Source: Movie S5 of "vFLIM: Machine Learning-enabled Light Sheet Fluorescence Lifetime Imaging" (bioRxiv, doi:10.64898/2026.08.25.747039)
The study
The authors build a light sheet microscope that measures fluorescence lifetime (how long a fluorophore stays excited before emitting) in living samples, with a machine-learning model that computes a lifetime for each voxel. They test it on beads, zebrafish larvae and Drosophila embryos.

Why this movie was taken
It is the test of large-volume, long-term imaging. One living Drosophila melanogaster embryo expresses His2Av-mRFP, a red fluorescent histone marking cell nuclei; no treatment is described. It was dechorionated, mounted in agarose and imaged from approximately stage 6 to stage 16. The single panel is a 3D rendering stitched from three tiles along the anterior-posterior axis, one volume every 4 min for about 12 h; the clock reads h:min:s. Colour gives lifetime, from green (0.5 ns) through white to purple (2.5 ns); brightness gives intensity. Intensity was corrected for stripes and matched to the first time point, so brightness over time is not raw signal. Scale bar 50 µm. The movie's viewing side is not stated.

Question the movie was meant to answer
How do the nuclei and the shape of the embryo change during development, and does the reporter's lifetime change over time or between regions?

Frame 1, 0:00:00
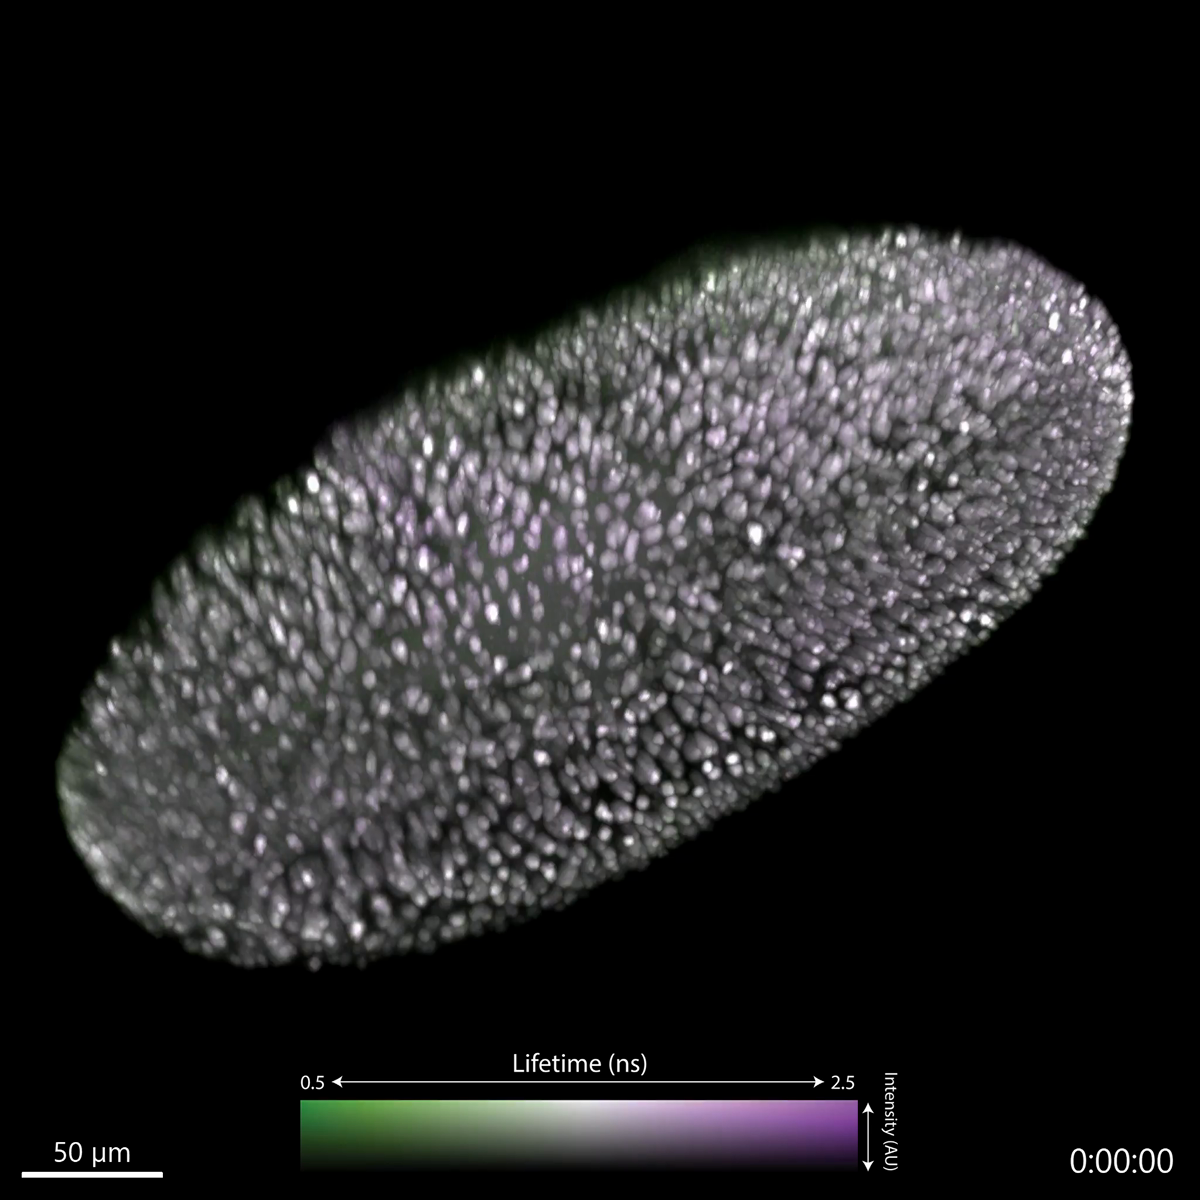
The Drosophila embryo is a sheet of cells wrapped around yolk, and His2Av-mRFP marks each nucleus by incorporating into chromatin as a histone variant. In other embryos at about stage 6, roughly 6,000 nuclei have just been enclosed by membranes and gastrulation is starting: myosin-driven constriction folds mesoderm and endoderm inward, then cell intercalation lengthens the germband. Later the germband retracts, the epidermis closes dorsally and organs form. The movie follows this remodelling and asks whether mRFP's lifetime, which depends on its molecular surroundings rather than on its concentration alone, changes with it.

Here the embryo is still a smooth ovoid about 400 µm long, covered by closely spaced nuclei with no segmental grooves, which fits an early stage. The nuclei are no longer uniform: they are small and crowded toward one end, but elongated and more widely spaced across part of the trunk, so cells there are probably stretching or have nuclei at different depths. Scattered compact, bright nuclei may hold condensed mitotic chromatin, though one frame cannot prove division. Lifetimes sit mostly mid-scale, around 1.5 ns, with modestly longer patches in the trunk. The dim haze between nuclei could be unincorporated histone or yolk autofluorescence. I cannot yet assign anterior or dorsal.

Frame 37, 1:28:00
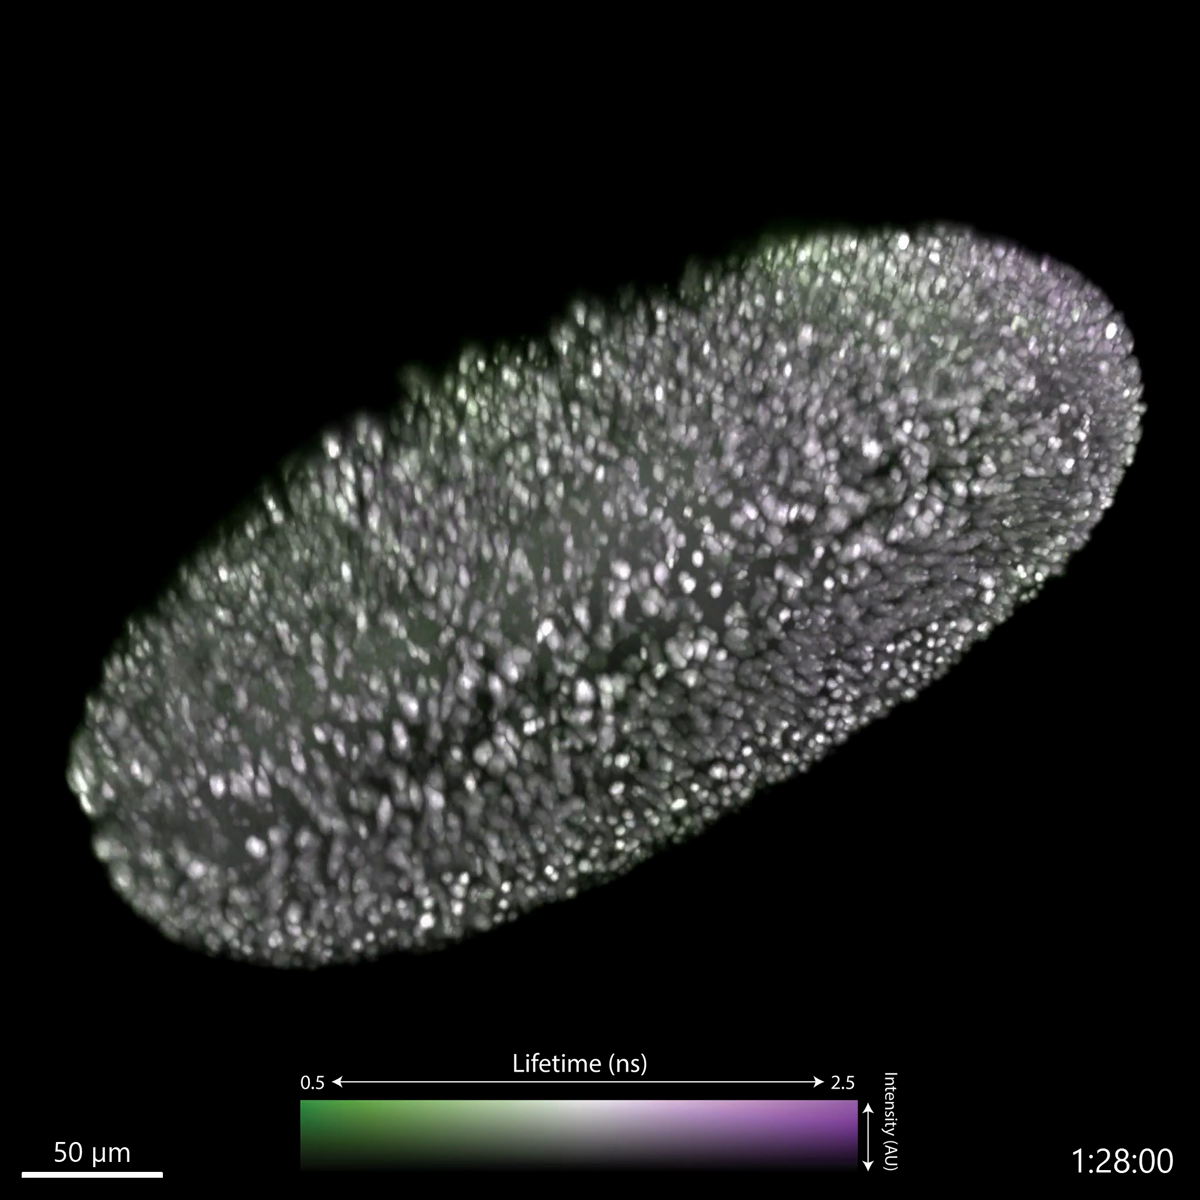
The embryo is extending its germband inside a nearly fixed outline. The nuclei stream toward one pole, at about 3 µm/min in the nearer half of the trunk during the first quarter hour, and slow to about 0.4 µm/min after 0:48; the far pole hardly moves. Over the same early minutes the two flanks drift toward the middle, so the tissue narrows as it lengthens. In other embryos a rapid phase of about 30 minutes wraps the posterior germband around the posterior pole while its anterior part stays ventral (PMC13060839). That pattern makes the pole receiving the flow more likely posterior, and this face ventral.

By 0:44 a lengthwise band of large, loosely spaced nuclei marks the line of convergence, probably beside the ventral midline, and it stays there next to a dense field of small nuclei. Packing tightens only slightly by 1:28, by roughly a tenth in the upper trunk, so cycle 14 divisions have not yet reshaped the whole sheet; individual divisions cannot be followed. A notch at the receiving pole deepens by 0:44 and persists, so tissue folds inward there.

Nuclear lifetime read from the scale eases by about 0.05 ns nearly everywhere, and the mid-trunk's longer-lifetime patch fades by about 1:00. More short-lifetime haze between or over nuclei could explain this without any chromatin change.

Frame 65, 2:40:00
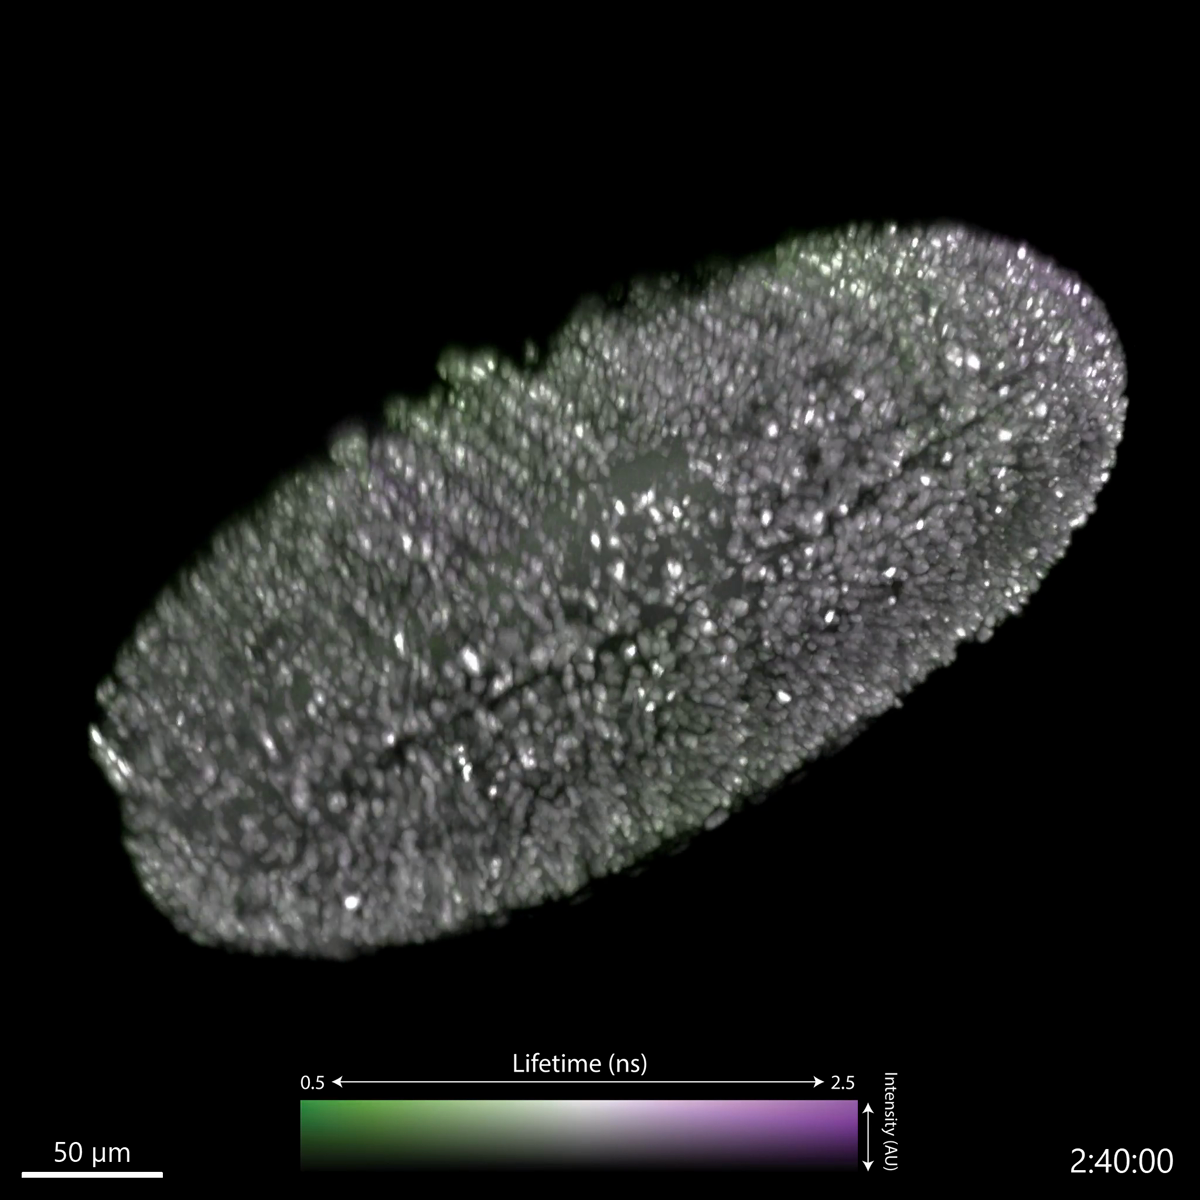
The embryo is refining its sheet into a denser, more even epithelium while a long seam sharpens along the trunk. By 2:40 a narrow groove with few nuclei runs along much of the body axis, flanked by rounded nuclei, where gaps were broader and patchier before. It is probably the ventral midline of the extended germband, around stage 9 to 10; a germband edge beside stretched amnioserosa is an alternative.

Clusters of compact, bright nuclei become prominent in the flank beside the groove around 2:04 to 2:16, then thin out, leaving small, crowded nuclei. That sequence fits a patterned round of mitosis. In other embryos, neuroblasts also leave this ectoderm about now, but delamination is not resolved here.

The polar notch persists, and the outline draws in slightly at that end. Nuclear lifetimes stay mostly mid-scale, and the longer-lifetime opposite pole and shorter-lifetime upper flank persist, so this remodelling brings no embryo-wide lifetime shift.

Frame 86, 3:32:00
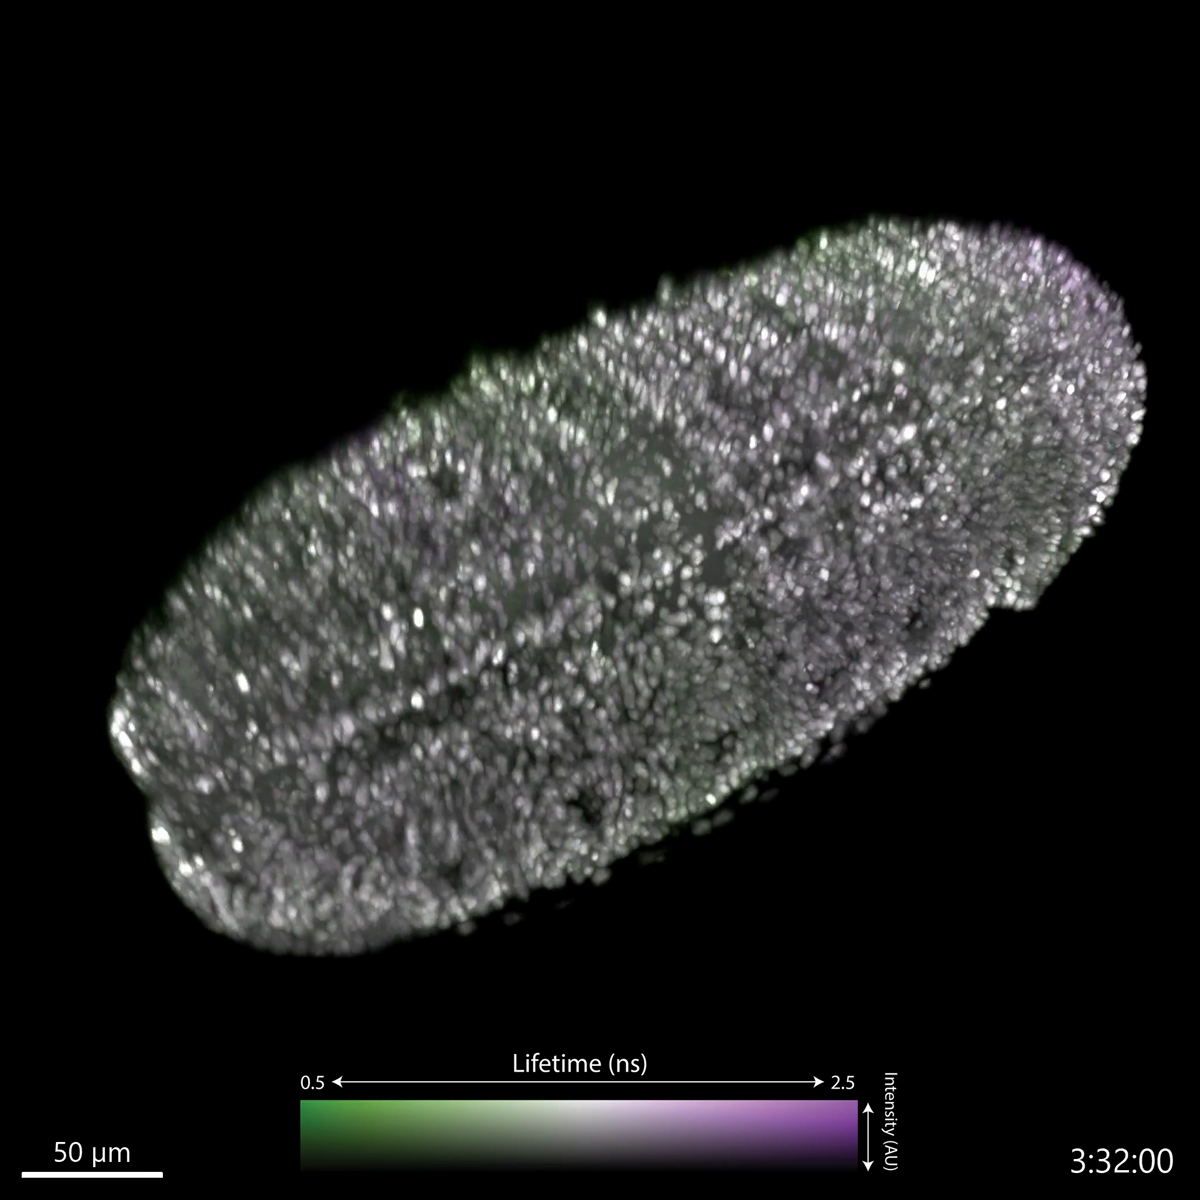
The ectoderm is probably starting to form segmentally repeated openings, which would place the embryo near stage 10 to 11. In the flank between the seam and the lower edge, small nucleus-free holes appear late in the interval, and several now lie in a row roughly 50 µm apart, about one segment. Tracheal pits fit best: in other embryos, trachealess-dependent placodes constrict apically and sink inward at this stage. Segmental furrows or local cell loss are alternatives. One similar gap in the opposite flank weakly supports the seam as the ventral midline.

The seam persists but stops being one clean line: compact, bright nuclei crowd beside it around 2:48 to 3:04, then its upper-pole half fills in while rows of nuclei border the other half. The polar notch deepens. Sparse, separate nuclei emerge beyond the lower flank, perhaps amnioserosa, and a sharp step forms where they end, in front of a bulging cap of dense tissue near the opposite pole. A thin amnioserosa meeting the thicker head would give such a step, though the bend of the germband around the posterior pole would too.

Lifetime remains regionally patterned without a further general shift over this interval.

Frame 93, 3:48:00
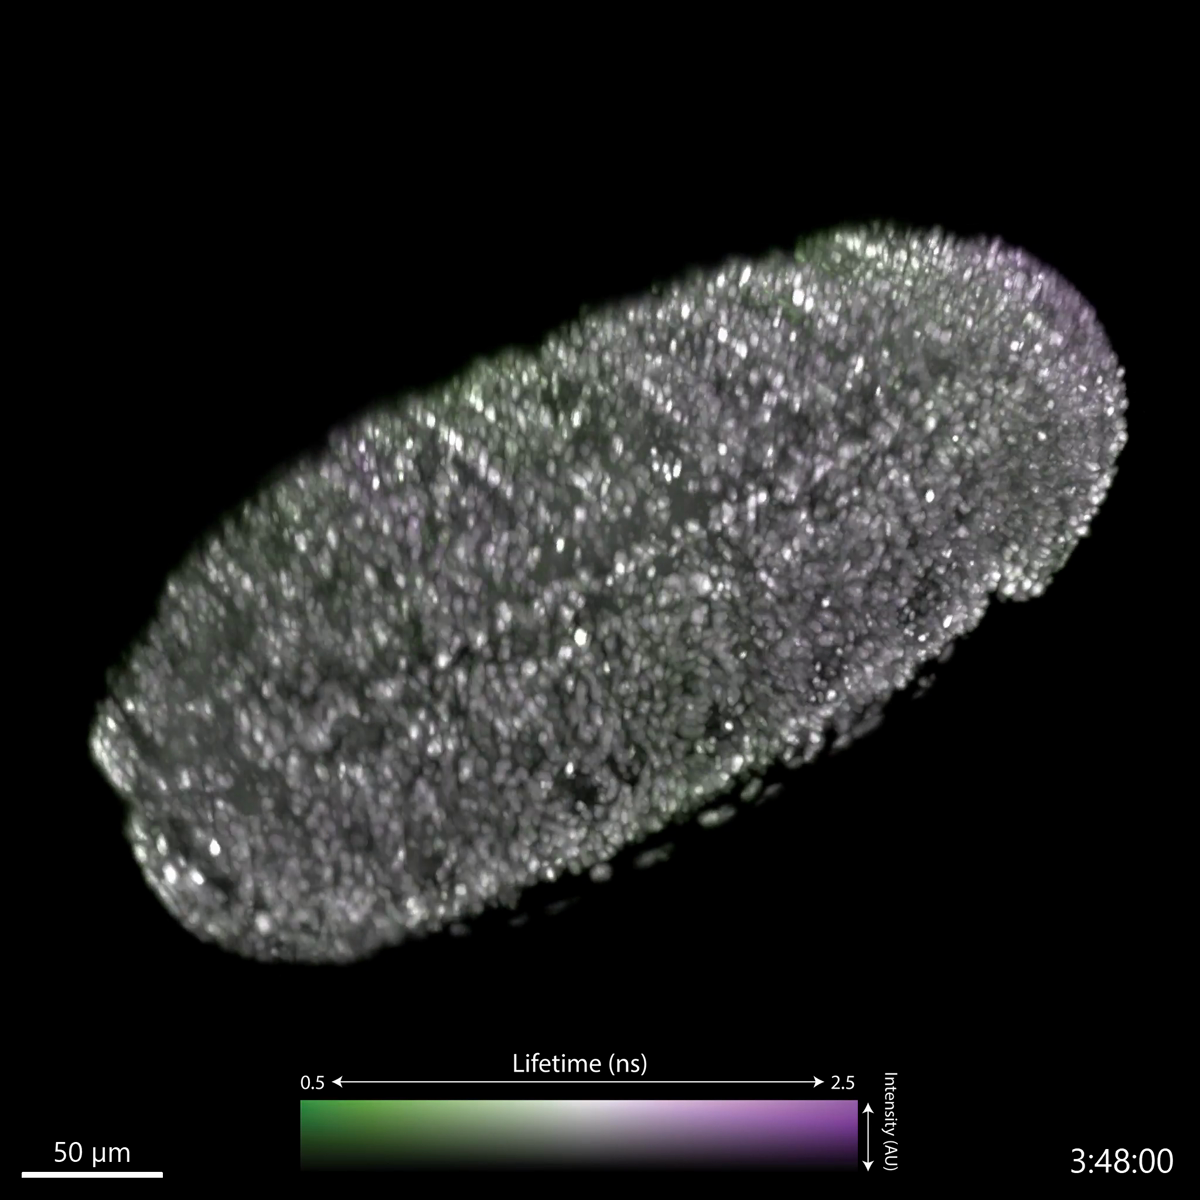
The ectoderm is keeping its segmental openings while the midline groove closes over. The row in the lower flank persists for the full 16 minutes and now includes about five gaps, roughly 40 to 60 µm apart. That stability argues against chance cell loss and strengthens the tracheal pit reading, although the nuclear marker cannot show apical constriction or an open lumen.

The groove loses its sharp border progressively toward the notched pole, and by 3:48 nuclei occupy much of its former course. Neighbouring cells may be meeting across the midline, or dividing or underlying cells may be filling the gap.

The separate nuclei beyond the lower edge are now clearer, and several are large, elongated and well spaced. This fits amnioserosa, whose cells flatten and stop dividing in other embryos, and would place dorsal tissue on that side. A few compact, bright nuclei remain beside the polar notch; mitosis or early cell death could explain them.

Regional lifetimes hold, including the longer-lifetime pole, so these changes bring no general shift in the reporter's lifetime.

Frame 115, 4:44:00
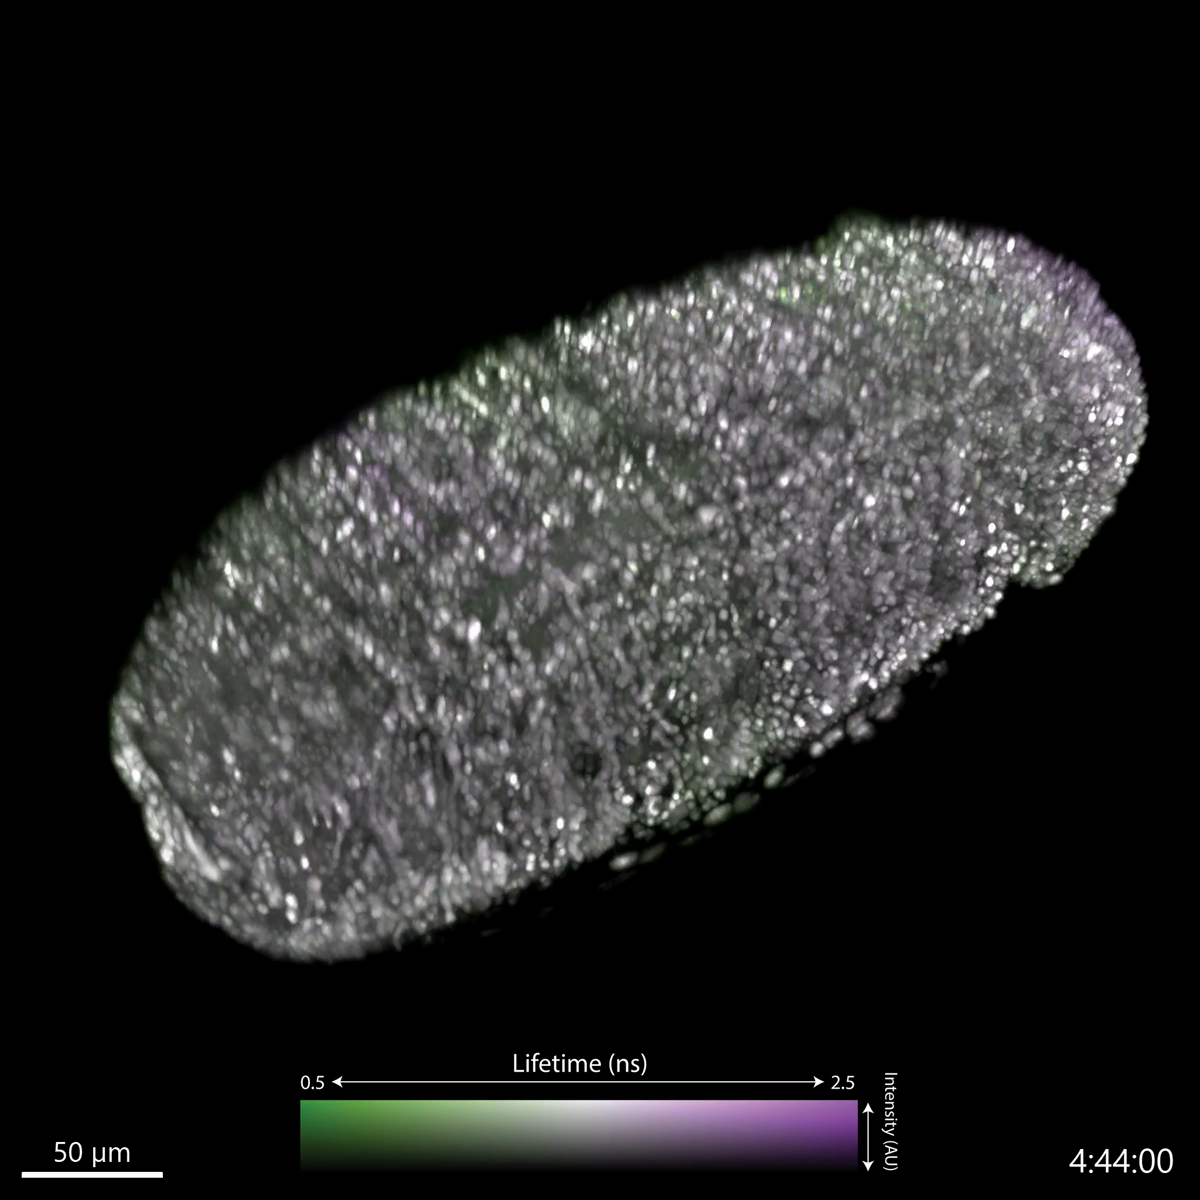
The embryo is probably moving through stage 11 toward germband retraction, as its ectoderm loses the midline seam and its openings narrow. The seam had not closed for good by 3:48 as I suggested: a line of nuclei beside a gap is visible again at 4:00 to 4:04, then breaks up by about 4:16.

Of the segmental row, one opening stays crisp and is now round and about 10 µm wide, while the others are faint or filled. Narrowing fits tracheal pits whose cells sink inward, but with most of the row indistinct, that reading is less secure.

In the notched half, nuclei become elongated and aligned in streaks. The compact nuclei at that pole give way to a strip of elongated nuclei lining the furrow. Cells there are probably stretching or being pulled, perhaps before retraction, which is not yet evident as directed movement. The presumed amnioserosa nuclei remain beyond the lower edge.

Regional lifetimes hold.

